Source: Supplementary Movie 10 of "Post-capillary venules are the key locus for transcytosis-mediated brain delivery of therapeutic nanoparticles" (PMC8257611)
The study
The authors inject liposome nanoparticles carrying an antibody against the transferrin receptor (RI7217) into the bloodstream of living mice. Through a cranial window over the somatosensory cortex, they follow how the particles interact with brain vessels and the surrounding tissue.

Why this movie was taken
Some circulating leukocytes take up nanoparticles, which makes these cells visible, and the authors followed such cells. Red is the Atto 550-labelled nanoparticles (RI7-L-A550), either as particles or inside leukocytes that took them up from the blood. Green is FITC-dextran circulating in the blood; it marks the vessel lumen. The vessel wall and the tissue outside have no label of their own. Single panel; 180 frames, clock from 00:00 to 23:52 (min:s), so about 8 s apart if evenly spaced. Scale bar 10 µm. Mouse strain, anaesthesia, vessel type, time after injection and whether each frame is one optical plane are not stated for this movie.

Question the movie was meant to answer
How do nanoparticle-carrying leukocytes behave at the vessel over time, and where are they relative to the lumen?

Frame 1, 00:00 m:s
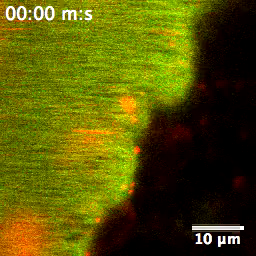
A brain vessel at least 35 µm across is carrying blood past a wall that itself has no label. Plasma containing FITC-dextran fills the lumen and stops sharply at the tissue side, so the barrier shows no obvious leak here. That edge marks the lumen's limit, while the endothelium, basement membrane and any mural cells lie in the dark just beyond it. Brain endothelial cells normally seal this border with tight junctions and display transferrin receptor, which the RI7217 antibody targets. Leukocytes can also take up the liposomes, and in other vessels, mostly venules, they tether, adhere, crawl and sometimes cross the wall. The movie tests which of these steps nanoparticle-laden cells take.

Blood is flowing: short nanoparticle-bright streaks within the lumen are probably carriers passing during the scan. Small, compact nanoparticle spots sit along the lumen edge, consistent with particles bound to or inside endothelium. A broad, hazy signal nearly 10 µm wide within the lumen is probably a loaded leukocyte, partly out of focus, and a smaller patch of about 3 µm near the wall could be part of another. Dim signals beyond the lumen could be perivascular cells, autofluorescence or particles. One frame cannot show whether any of these is adherent, moving or outside the vessel.

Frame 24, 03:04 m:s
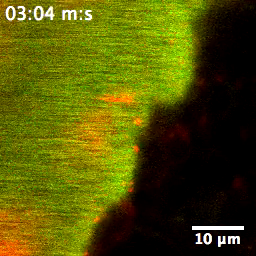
At least two nanoparticle-loaded cells, probably leukocytes, are holding their place while blood flows past, which suggests they are attached to the endothelium. The broad signal near the lower end of the vessel persists for three minutes and shifts only a few micrometres away from the visible wall, partly leaving the field, which fits slow crawling. A second diffuse, cell-sized signal, beside the bend in the wall, also persists and changes outline. Since neither is sharp, they may sit on wall above or below the focal plane, so overlap with FITC-dextran does not prove they are inside the lumen.

Other carriers touch the wall briefly. The compact patch near the wall at the start was gone within about 30 s. A loaded body about 3 µm across appears near the lower margin at 00:24, shifts only about 1.5 µm toward the wall by 00:48, far slower than the blood, and is gone by about 01:04, as in slow rolling or short adhesion. The streak at 01:36 is probably a carrier in free transit. The patch now at the bend, about 5 × 2 µm, is thick enough to be a cell slowing there.

Small nanoparticle spots along the endothelial edge stay in place, consistent with bound or internalised particles. The dextran boundary is unchanged, and no cell has visibly crossed it.

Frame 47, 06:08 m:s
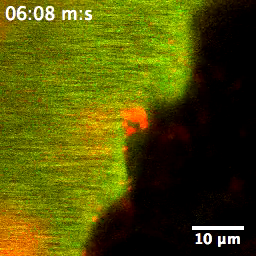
A nanoparticle-loaded cell, probably a leukocyte, has arrested at the bend in the wall and may be starting to work through the endothelium. By 03:36 it lies at the lumen margin. Over the next minute it compacts against the wall into a granular body about 5 µm across, then holds there against the flow while changing shape, as an actively adherent cell would. Part of it now projects past the dextran edge, though overlap at this resolution cannot prove crossing.

After about 05:04 the wall itself responds: just beyond the cell, the lumen edge bows inward, and a nanoparticle spot on that edge moves about 2 µm with it. Spots farther along barely shift, so this is local. The endothelium is probably being lifted by something unlabelled, perhaps the cell's nanoparticle-poor portion pushing beneath it. Faint dextran signal in the new gap could be slight plasma entry or out-of-focus lumen. An unlabelled cell on the luminal side, displacing plasma, is an alternative.

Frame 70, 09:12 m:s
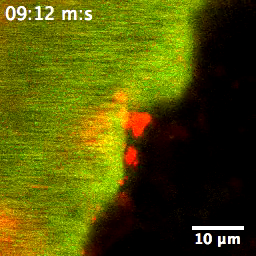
The leukocyte at the bend is probably now mostly beneath the endothelium and sending cargo forward along it. Its main body, still about 5 µm across, keeps changing shape while hardly advancing, but it has lost most of its overlap with dextran, and since about 08:08 a dark rim has intermittently separated it from plasma.

The wall's displacement is also extending. The lumen edge briefly relaxed outward near 06:40, bowed in again by 07:12, and has now carried endothelial spots farther along inward by about 1.5 µm. Nanoparticle-bright granules travel through the gap this opens. One leaves the main body at 06:48–06:56 and advances about 5 µm along the wall in a minute, until it reaches the spots farther along. A second follows more slowly from about 07:50. At 09:04 the main body stretches to nearly 10 µm and strings out a chain of granules, and by 09:12 these have merged into a body of about 2.5 × 4 µm in the gap while the main body shrinks by about the same amount. This handover favours one cell moving vesicles into an unlabelled front over a second cell entering focus, and makes a luminal cell displacing plasma less likely.

On the luminal side, fresh nanoparticle signal overlapping dextran gathers against the bend: perhaps the first cell's trailing part, or the neighbouring diffuse cell approaching.

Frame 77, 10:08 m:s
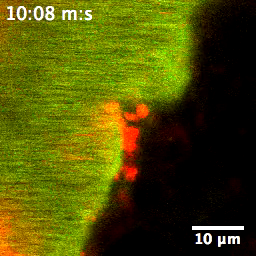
The nanoparticle-loaded leukocyte is now moving along the wall beneath the endothelium. Its main body and the smaller one ahead each advance about 3 µm in under a minute, keeping their spacing, and by 10:00 faint nanoparticle signal bridges them. This favours one elongated cell, with unlabelled cytoplasm between its loaded compartments, over two independent cells. The endothelium continues to yield ahead of it: its nanoparticle spot beside the leading body moves inward by about another micrometre.

Material is also passing from the luminal side to the bend. The small cap overlapping dextran at 09:12 shifts toward the tissue, becoming a compact lobe at the margin by 09:28, and a second lobe follows it from 09:36. A dark notch between the lobes probably contains unlabelled cell body displacing plasma. This could be the first cell's rear being drawn through, or a second cell using the same site, as leukocytes often do in inflamed venules. No dextran plume spreads into the tissue, so any opening probably stays tight around the cell.

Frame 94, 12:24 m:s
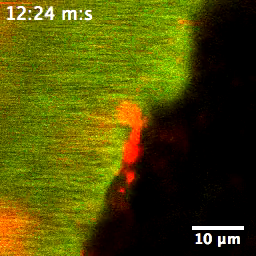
The leukocyte is now straddling the vessel wall, apparently with a luminal lobe feeding through a narrow passage into the part already under the endothelium. At 12:24, a nanoparticle-loaded lobe about 5 µm across still overlaps dextran at the bend, joined by a neck under 2 µm wide to the subendothelial body. Such an hourglass shape is typical of diapedesis, and favours one cell, though a second following closely remains possible because the link was broken from about 11:36 to 12:16.

Before that, two loaded lobes flanked a dark pocket at the bend, which narrowed until they merged. Unlabelled cytoplasm or the nucleus probably left it, perhaps through the passage. The lobes noted earlier as passing toward tissue therefore had not fully crossed.

Beneath the wall, the main body advances about 2 µm, and a granule appears ahead by 11:12, probably in the leading edge. The wall stays lifted, with the lumen margin beside the front now more than 4 µm inside its starting line, and without visible dextran spread. The other cell lower in the vessel spreads back into view, so it too remains attached.

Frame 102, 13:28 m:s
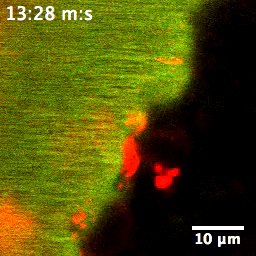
Part of the nanoparticle-loaded material beneath the endothelium has broken away from the wall and entered the perivascular region, probably as a leukocyte leaving the vessel. After creeping along the wall for minutes, the subendothelial body bulges tissueward by 12:48, sends out a finger by 12:56, and by 13:04 the finger's tip is separate. It then swells into a lobed body about 5 µm across, roughly 8 µm from the body it left. Such an abrupt exit suggests it found a gap in the basement membrane or mural layer, as leukocytes do in other venules. Whether it has passed the glial boundary is unknown.

The lifted endothelium settles back toward the tissue below the bend by 13:20–13:28, supporting unlabelled cytoplasm having left that space. No dextran plume follows.

A large wall-bound body and a shrinking luminal lobe remain, their neck broken since 12:32. This weakens my one-cell reading: two cells following the same route now seem likelier, though unlabelled cytoplasm could still connect them. Farther down, new loaded granules gather at the luminal margin, perhaps another leukocyte.

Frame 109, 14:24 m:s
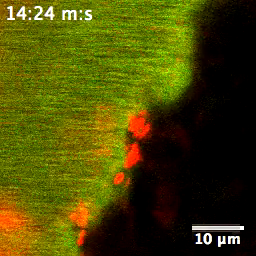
The nanoparticle-loaded body that left the wall keeps migrating through the perivascular region. It elongates by 13:44, moves several micrometres along the vessel's tissue side, then dims and blurs after 13:52, probably moving out of the focal plane rather than losing its cargo.

At the bend, the material left behind acts as a second leukocyte still crossing. Its wall-bound body reconnects with the shrinking luminal lobe at 13:36–13:44, separates at 13:52, and touches again by 14:08–14:16. Meanwhile the upper lobe grows to about 5 µm and loses most of its dextran overlap, suggesting its cargo has left the plasma for the space beneath the endothelium. The lower body shrinks as this happens, so some cargo may have flowed backward within one cell. At its other end, it stretches along the wall at 13:52 and leaves a granule about 2 µm across, perhaps in its leading edge.

The reconnections favour one remaining cell, though two in file remain possible. No dextran plume appears. Farther down, the loaded granules persist at the luminal margin, consistent with another attached cell.

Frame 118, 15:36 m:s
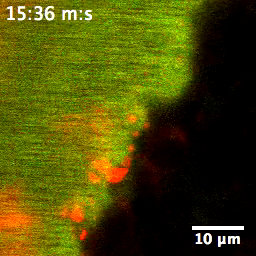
The second leukocyte has cleared the bend, crawled along beneath the endothelium, and now seems to be pushing material back into the lumen. Its upper lobe leaves the crossing site by 14:48 and travels about 7 µm along the wall by 15:12, near 9 µm/min, a speed typical of crawling neutrophils. Its forked front advances more slowly, so the loaded parts converge and fuse into a crescent by 15:28, strengthening the one-cell reading.

Behind it, the endothelium settles outward and plasma refills the bend, leaving small nanoparticle spots along the margin. The wall is evidently lifted only while a body lies beneath it, and no dextran plume appears.

From 15:28, nanoparticle signal overlapping dextran spreads from the crescent's luminal side, and by 15:36 the crescent has shrunk. This suggests reverse transmigration at a new site, about 10 µm from the first. However, a faint luminal spot was already nearby at 14:48, so a separate adherent cell, or tilted wall overlapping lumen, remains possible.

The first emigrant has faded from view, probably out of focus; the lower margin cell holds its place.

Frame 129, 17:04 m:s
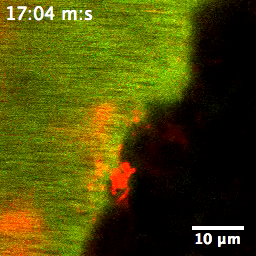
The leukocyte's cargo has moved into the lumen and then returned beneath the endothelium, so the reverse transmigration I suggested at 15:36 was probably not completed. At 15:52 nearly all the bright nanoparticle signal overlaps dextran, and the subendothelial crescent is almost gone. By 16:08 a compact body has reappeared outside the lumen, joined by a narrow neck to a shrinking luminal patch. It grows as that patch fades, reaching about 4 × 8 µm by 17:04. One cell probably straddled the wall and reversed, although one leukocyte leaving as another entered through the same opening would look similar.

The endothelium between this site and the original bend is lifted again. The movement begins at about 15:44, while most cargo overlaps the lumen, and is complete by 16:08, when nanoparticle spots form a thin line displaced about 2 µm inward over a dark dome. The dome is probably the nucleus and unlabelled cytoplasm of this cell, which would mean its body stayed beneath the wall while its cargo shifted. An unlabelled companion is also possible. No dextran plume appears.

The lower margin cell loses its granules after 16:16, by detaching or leaving focus; the diffuse cell beyond it stays.

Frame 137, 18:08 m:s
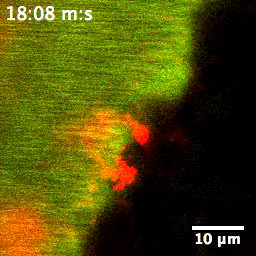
The original bend is being used again: a nanoparticle-loaded leukocyte on the luminal side probably begins crossing there, making this at least the third passage of cargo at that site. Its diffuse signal gathers toward the bend from 17:28. Between 17:44 and 18:00 a compact lobe appears beyond the dextran edge, tethered to it by a bright arm, and by 18:08 the arm has thinned while the lobe, about 3 × 5 µm, remains. Such a pause followed by abrupt entry suggests a cell squeezing through a permissive endothelial site. The diffuse neighbour noted since 03:04 is the likeliest source.

The earlier subendothelial body compacts until 17:44, then loses its faint trailing edge and spreads slightly back toward the bend, touching a luminal patch again. Its crossing therefore still looks unsettled.

Between the two bodies, the dark dome narrows but stays lifted, probably around unlabelled cytoplasm or a nucleus. One cell wrapped around this fold cannot be excluded. No dextran plume spreads; the lower diffuse cell stays attached.

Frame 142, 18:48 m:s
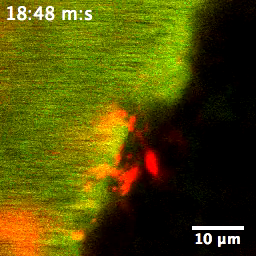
The nanoparticle-loaded lobe that entered at the bend has pulled well ahead of it and is crawling away outside the lumen, so at least this part of the leukocyte now moves freely. The bright arm parts by about 18:24, leaving a small stub at the bend, but a faint strand still runs from the bend toward the lobe, probably a thin tail. The lobe lengthens to about 5 µm and moves some 6 µm along the vessel's tissue side, accelerating from about 6 to 14 µm/min between 18:24 and 18:48, as if a rear held at the crossing site were paying out.

It passes over the outer face of the dark dome, which widens between it and the lifted endothelial spots. The dome is therefore probably unlabelled cell body, either this leukocyte's own nucleus and cytoplasm or a companion. Luminal cargo near the bend contracts toward the stub but persists, so a trailing part or another cell is probably still inside.

The lower subendothelial body barely advances and keeps a thin link to its luminal patch, its crossing still unresolved. Farther down, a compact loaded granule gathers at the luminal margin again, perhaps part of an attached cell. No dextran plume appears.

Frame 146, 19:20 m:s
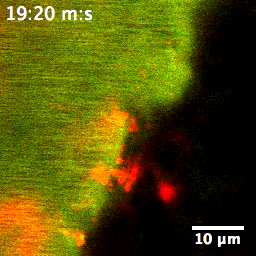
The escaped part of the leukocyte now leaves the vessel wall and heads outward through the perivascular region. Its nanoparticle-loaded lobe travels about 6 µm in 32 s, roughly 12 µm/min, and extends its distance from the dextran edge from about 6 to 10 µm while rounding to 3–4 µm. The faint strand trailing toward the bend fades by about 19:12, probably as a tail retracts or loses focus.

The dark dome stays lifted without the lobe beside it. It therefore more likely holds the cell remaining at the wall, though a long unlabelled rear of the escaped cell is possible.

That lower cell keeps remodelling across the endothelium. Its subendothelial cargo splits into two prongs at 18:56–19:04, then regroups as granules by 19:20, while its linked luminal patch compacts to about 4 µm. Cargo shifts within it, but net crossing is not apparent. The stub and luminal cargo at the bend persist.

No dextran plume extends from the bend. Deeper in the tissue, more than 10 µm outside the wall, a very faint dextran-channel signal begins to rise from about 19:04. It could be plasma reaching the tissue or a structure drifting into focus.

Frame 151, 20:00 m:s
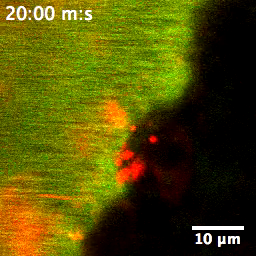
The leukocyte straddling the lower site has probably finished crossing, settling the question left open since 17:04. Its luminal patch shrinks and merges with the subendothelial cargo by 19:36. From 19:44 nearly all of this nanoparticle signal lies clear of dextran, as a cluster of granules about 5 µm across. The cluster then draws toward the bend, while plasma refills the margin behind it by 2–3 µm, as if the endothelium were settling once the cell's rear withdrew. Its approach to the still-lifted dome fits the dome being this cell's unlabelled body, though a companion remains possible.

At the bend, the stub breaks up: one granule moves about 5 µm along the dome's outer face by 19:52, then stops, leaving a small spot behind. It could be a cargo-filled vesicle within unlabelled cytoplasm or a shed fragment. The adjoining luminal cargo compacts but has not followed, so another cell may be waiting there. The escaped lobe blurs and fades from 19:28, probably leaving focus.

The faint dextran-channel signal in the tissue keeps rising, as a broad patch over 10 µm outside the wall, to a few per cent of lumen brightness. No bright plume joins it to the bend, so slow seepage from somewhere out of plane and a focal shift both remain possible.

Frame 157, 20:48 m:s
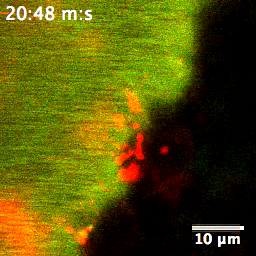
The cell waiting on the luminal side of the bend, probably a leukocyte, now starts feeding cargo through the wall, a fourth passage at this site. Its nanoparticle-loaded body stretches to about 6 µm by 20:16–20:24, and a thin strand extends from the small spot left at the bend. By 20:32 a compact rod lies beyond the dextran edge. It then lengthens to about 5 µm, barely 1 µm wide, toward the earlier cluster, while the luminal body thins and fragments. This order favours entry from the lumen, although the cluster's cell could have extended cargo toward the bend. Most of the new cell is probably still inside.

The earlier subendothelial cluster regroups into two lobes without advancing, so its approach to the bend has paused. The lone granule drifts another 3 µm tissueward, within a dim, cell-sized outline that has been there since the start, so it is more likely a resident perivascular cell than a leukocyte.

Farther down, loaded granules gather and fork at the luminal margin, perhaps a cell probing there. The faint dextran-channel patch in the tissue continues to brighten, still without a visible stream from the bend.

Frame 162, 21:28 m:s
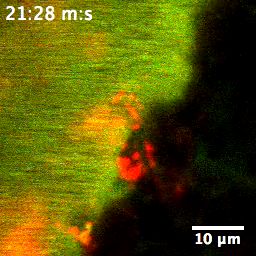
The nanoparticle-loaded material beneath the endothelium is reorganising into what looks like one leukocyte body. The rod from 20:48 breaks into a row of granules and shifts about 2 µm tissueward, while the cluster's lobes join into a cup by 21:12. Together they surround a widening dark pocket, in an outline about 7 µm across, probably unlabelled nucleus and cytoplasm excluding plasma. The gap between the rod and the spot at the bend also widens, so the fourth passage I inferred is less certain: the rod may belong to the cluster's cell, or the newcomer's unlabelled body may be entering.

On the luminal side, diffuse cargo about 8 µm wide gathers from 20:56, and the smaller body curves into an arc pointing toward the bend. More loaded material is probably staged there, without visible crossing.

In the tissue, the lone granule dims as it moves but can be followed: it runs about 8 µm outward between 20:48 and 21:20, near 15 µm/min, then stops. Such a dash is too fast and straight for diffusion, and suggests carriage by a moving, mostly unlabelled cell. The lower margin granules stay attached.

The faint dextran-channel signal beyond the wall reaches its highest level near 21:20, branching around the dim perivascular cell at under a tenth of lumen brightness. It could be slow leakage spreading in the tissue, or a structure brought into focus.

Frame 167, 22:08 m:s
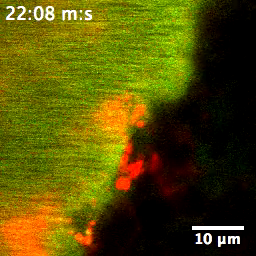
The leukocyte beneath the endothelium is probably resuming its crawl along the wall, away from the bend. Its nanoparticle-loaded body compacts until 21:44, when a dark indentation appears in the plasma just ahead, probably an unlabelled leading edge. By 21:52 cargo fills that space as a bud, which by 22:08 is a knob about 2.5 µm across, nearly 2 µm beyond the body's earlier end. This sequence fits cytoplasm spreading first and loaded vesicles following.

At the same time, cargo lines the lifted endothelium back toward the bend as a column 1–1.5 µm wide, making the loaded outline about 10 µm long. Because the central mass thins as the column grows, redistribution within one cell is likely, but the column's top nears the luminal cargo, so fresh entry remains possible. The tissue-side rod dims and drifts outward, weakening my view that it belongs to this body.

The luminal cargo tightens against the bend without visibly crossing there. The lower cells stay attached. The faint dextran-channel signal in the tissue dims somewhat but persists, and no bright stream links it to the bend.

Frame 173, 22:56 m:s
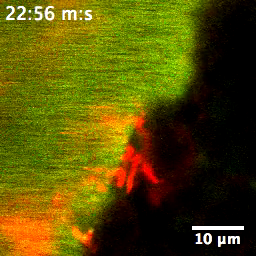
A nanoparticle-loaded leukocyte on the luminal side of the bend is now probably crossing there, the clearest fresh entry since 18:08. Its cargo draws into a compact body against the margin by 22:24, and by 22:32 a bright lobe projects past the dextran edge. The lobe stretches along the outer face of the dark pocket as the luminal body shrinks, and by 22:56 only diffuse luminal signal, a small plug at the bend and a faint trail remain. This order fits cargo moving through the wall, though some may have detached or left focus.

The body beneath the endothelium opens into prongs instead of advancing. Two lie along the wall and, by 22:56, a third about 5 µm long points tissueward. The faint trail runs from the plug along the pocket's outer face to this third prong, the same route the lobe took after entering at 18:08. The prong is therefore probably fed by the entering cargo, although an exploratory protrusion of the resident cell is possible. The front along the wall gains under 1 µm, so the crawl I inferred at 22:08 has not continued.

Loaded patches also gather on the luminal side beside this body from 22:32, perhaps part of the lower diffuse cell spreading toward it, or cargo straddling the wall again. The faint dextran-channel signal in the tissue persists.

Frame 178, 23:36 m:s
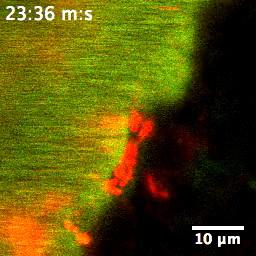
The nanoparticle-loaded leukocyte beneath the endothelium gives up its spread of prongs and stretches along the wall, while cargo near it moves outward and more joins at both ends. By 23:04 its tissueward prong is no longer attached, and the trail linking it to the bend is fading. Granules lie just beyond, and by 23:36 they form an arc about 5 µm long, a few micrometres from the body. The prong was therefore probably part of a departing cell, though the dim signal already there could be another cell coming into focus.

From 23:20 the luminal patches beside its lower end fuse with the body, as if a luminal portion or a second cell were joining through the wall.

At the bend, the plug barely changes until 23:20, then sends a strand toward the body and becomes two lobes by 23:36. The dark pocket between them nearly closes, giving a chain about 16 µm long: one stretched cell or, more likely, two in file. Luminal cargo persists there, so the crossing I inferred at 22:56 is incomplete. The lower cells stay attached. The faint dextran-channel signal in the tissue persists, with no bright stream from the bend.

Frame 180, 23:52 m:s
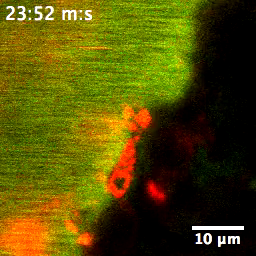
The leukocyte beneath the endothelium closes its split end: two loaded prongs curve together by 23:44 and meet by 23:52, forming a nanoparticle ring around a dark pocket about 2 µm wide. The pocket is probably a nuclear lobe or unlabelled cytoplasm, though its faint dextran signal leaves room for a trapped plasma pocket or out-of-focus lumen. The front gains only about 0.5 µm, so the cell is remodelling rather than crawling.

At the bend, the outer lobe shifts about 2 µm back from this body. Their link thins to a strand at 23:44 and parts by 23:52, favouring two cells in file over one stretched cell. Both lobes at the bend now overlap dextran more, so that cell may be slipping back toward the lumen, and its crossing ends unresolved.

The tissue-side arc shortens to about 4.5 µm without leaving. The lower cells stay attached. No bright dextran stream pours through the crossing sites, but the faint patch that rose in the tissue after about 19:04 is still there at about a twentieth of lumen brightness. The repeated traffic has therefore opened no gross leak, while a slow one is not excluded.

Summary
Nanoparticle-loaded cells, probably leukocytes, attach to the wall of a flowing brain vessel, and some of their cargo passes outside the dextran-filled lumen. One cell arrests at a bend in the wall by 03:36. From about 05:10 the lumen margin and its nanoparticle spots bow inward, as if a largely unlabelled cell body were pushing beneath the endothelium, and from 06:48 to 09:12 granules move from the cell's main body into the gap. By 12:24 loaded material forms an hourglass across the margin. A fragment or cell leaves the wall at 12:48–13:04 and migrates through the perivascular region until it fades. Other material crawls along the wall at about 9 µm/min, and cargo shifts into the lumen and back at 15:28–17:04. Another lobe enters at the bend by 18:08 and heads into the tissue by 19:20, at 6–14 µm/min. Later entries are less certain. At 23:52 a ring-shaped body lies beneath the endothelium, lobes at the bend remain unresolved, and a loaded arc lies in the tissue. The lower diffuse cell stays attached throughout. No bright dextran plume leaves the crossing sites, but a faint dextran-channel signal appears in the tissue from about 19:04, peaks near 21:20 at under a tenth of lumen brightness, and persists.

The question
The movie answers this partly. Loaded cells arrest, change shape, crawl along the wall and apparently cross it. Their cargo is found overlapping the lumen, straddling its edge (12:24, 18:08), just outside it (20:48, 23:52) and up to about 10 µm beyond it (19:20). The sequences at 12:48–13:28 and 17:44–19:20 show outward movement best. Three things stay open: the number of cells, because only cargo is labelled; their exact layer, because endothelium, basement membrane and glial boundary are unlabelled; and whether luminal overlap means inside the lumen or on wall above or below focus. Net entry into brain parenchyma is not shown.

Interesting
First, the bend is used repeatedly, with at least three passages of cargo, and cargo at 18:08–19:20 and 22:32–23:04 follows the same path along the outer face of a dark pocket. In inflamed muscle and skin venules, neutrophils likewise leave one after another at hotspots, often beside perivascular mast cells [PMC9672103], and through pericyte gaps [PMC3448630]. A dim, cell-sized body sits beside this bend from the start, so a resident perivascular cell might mark the site. I am fairly confident of the reuse, not of its cause. Labelling junctions, pericytes and perivascular cells, then mapping crossings along many vessels, would test this.

Second, the lumen margin lifts by about 2 µm at first and by more than 4 µm beside the advancing front, and settles back (13:20, 15:12). In other venules, contractile endothelial actin around the passing cell limits leakage [PMC4737874], and the lack of a plume here fits such a seal. The late, faint dextran-channel signal is a caution: it could be slow leakage after repeated crossings, or a structure drifting into focus. I am confident of the displacement and much less so of the seal. Membrane-labelled endothelium with small and large tracers, imaged in volumes, would separate these.

Third, cargo moves back toward the lumen (15:28–16:08, perhaps 23:52). In muscle venules, neutrophils can migrate from the tissue side back into the lumen [PMC4504024], so this could be aborted or reverse transmigration. It could also be loaded vesicles shifting inside one straddling cell, and the wall's renewed lifting at 15:44–16:08, while cargo overlapped the lumen, leans that way. My confidence is low. Leukocytes with labelled cytoplasm and nuclei, with and without nanoparticles, would separate these and show whether cargo alters crossing.

